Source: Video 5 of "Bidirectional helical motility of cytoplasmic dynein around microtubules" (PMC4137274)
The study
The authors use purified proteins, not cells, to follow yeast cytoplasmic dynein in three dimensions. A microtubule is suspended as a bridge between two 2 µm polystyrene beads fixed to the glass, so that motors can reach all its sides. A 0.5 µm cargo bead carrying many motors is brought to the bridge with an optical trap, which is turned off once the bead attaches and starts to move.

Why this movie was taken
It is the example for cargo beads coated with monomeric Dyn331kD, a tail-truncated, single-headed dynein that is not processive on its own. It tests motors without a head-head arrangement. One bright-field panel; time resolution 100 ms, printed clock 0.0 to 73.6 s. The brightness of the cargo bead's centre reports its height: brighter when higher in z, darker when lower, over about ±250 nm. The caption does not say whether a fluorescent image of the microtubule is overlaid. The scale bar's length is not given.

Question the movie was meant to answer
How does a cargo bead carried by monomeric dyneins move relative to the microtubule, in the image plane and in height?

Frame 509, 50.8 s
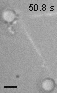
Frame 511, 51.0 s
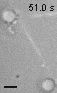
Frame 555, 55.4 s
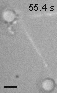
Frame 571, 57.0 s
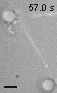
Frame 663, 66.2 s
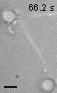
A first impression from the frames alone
The apparent reversal at 64-66 s may be a hidden sixth turn. Seen: at 58.8-61.4 s the bead goes from bright near the top, to faint, to bright on the far flank, and the notes count a turn. At 63.0-66.2 s it goes from bright over the track, to faint, to bright on the far flank, and the notes call a backward swing. The sampled sequences are very similar, and the main difference is whether a weak dark phase appears. Inference: the second episode could be a fast passage underneath whose dark phase was weak. The choice decides whether the motors truly reverse and whether circling stops near the anchor.

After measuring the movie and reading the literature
Late swing looks backward, not a hidden turn
Near the end of its run, one bead pulled by single-headed dyneins slides from the top to the far side of its microtubule without the near-side step and dark underside seen in all five of its clear turns, so a hidden sixth turn is unlikely, although the bead fades so much midway that its height there cannot be fixed.

Limits first. This is one event, in one bead, in the only monomer movie. The decisive test, every original uncompressed frame, cannot be run: I had frames 0.2 s apart, and the critical ones lie between two compression keyframes.

The question is whether a bead drawn by single-headed dyneins made a sixth turn around its microtubule at 64-66 s, or swung back.

I removed the static background and measured sideways position and signed brightness. Five clear turns give the reference. In 5 of 5 the bright bead gives way to a dark one on the facing flank, stays dark for 1.4 to 12.6 s while passing underneath, and turns bright on the far flank.

The event shares the bright-faint-bright outline, so the first reader's description is fair. But the bead fades while already moving toward the far flank (+0.2 to -0.8 px) and never appears on the facing flank. No dark phase is seen; the one negative reading is a background residue present at other times. When I added turn 5's dark patch to the two unresolved frames, 20-30% of its strength was recovered. These results argue against a hidden turn.

Other measurements go against a simple backward swing. Earlier over-the-top passes stayed at brightness 21-28; here the bead falls to 8 and is lost for two kept frames. The next crossing, at 66-71 s, is also dimmer in the middle (14-16) than at the flanks, which a plain circle does not predict, so brightness is a poor guide to height in this stretch. The reappearance jumps from 7 to 24 exactly at a keyframe. Dark phases weaken along the run, and Video 2 has turns with faint undersides. A pale, fast underpass therefore survives at about 20%; a loose backward swing is my choice, at about 65%. A second leftward movement at 71-73.6 s, bright throughout, fits such swings.

In the paper, Figure 4A very probably shows this bead: my track in a similar projection reproduces its loops, the dip at 56 s and the last low loop. After that loop the published trace never goes low again and ends in an unremarked zigzag. It rests on the same brightness reading, and Methods admit poor fits near mid-height, so it agrees but does not confirm. Reversals are reported for dimeric and full-length dynein, single dimers switch sideways direction often, and occasional opposite movement is known for monomeric kinesin-6.

What is seen is an ambiguous second of film leaning toward an ordinary back-swing. The cause, and any role of the nearby anchor, are untested.

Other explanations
(1) Fast hidden passage underneath, a sixth forward turn: about 20%. For: mid-crossing near zero rather than bright; dark minima weaken along the run (-38 to -17); Video 2 shows turns with faint undersides; the dim middle of the 66-71 s crossing shows the height reading is unreliable here. Against: no facing-flank sample; at most 0.6 s between resolved positions, against a shortest dark run of 1.4 s; turn 5, about 1 px upstream and 4 s earlier, reached -17; a dark patch of 20-30% of that is recoverable; no focus change.

(2) Compression hides the true path: about 15% as main cause. For: all unresolved frames are predicted frames and the largest jump is at a keyframe. Against: the 64.8 s keyframe itself shows fading to 11 at s=-0.5, and predicted frames coded sign flips elsewhere. The injection was made after decoding, so it does not test this.

(3) Focus drift: not supported; static bead and anchor are steady.

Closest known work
PMC4137274 (source, opened) is nearest: same assay and motor; Figure 4A plots the probable trace, and Figure 2D and Figure 2-figure supplement 4 show explicit reversals for dimer and full-length dynein. Differs: no monomer reversal is discussed.
PMC7876049 (opened, passages): beads with monomeric or CYK4-bound MKLP1 kinesin-6 show less persistent helices with occasional opposite sideways movement. Same: back-swings with single heads. Differs: kinesin.
PMC9537190 (opened, passages): outer-arm dynein beads turn only right-handed (32 beads); attributes bidirectional cytoplasmic dynein to few motors fluctuating left and right.
PMC4569553 (search opening only): gliding microtubules; different geometry.
Left as new: at most one unremarked, ambiguous swing in a monomer bead.

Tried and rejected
Strongest-blob tracking fails at 65.2-65.4 s: it jumps 2 px along the track to a fixed background residue, so a fixed-position template with off-track null was added. High-gain frames saturated. Even-numbered frames were not available. Focus drift tested and rejected. Figure 4A is too coarse to time its final red segment. Injection was done on decoded frames only; re-encoding with the original codec could not be reproduced.

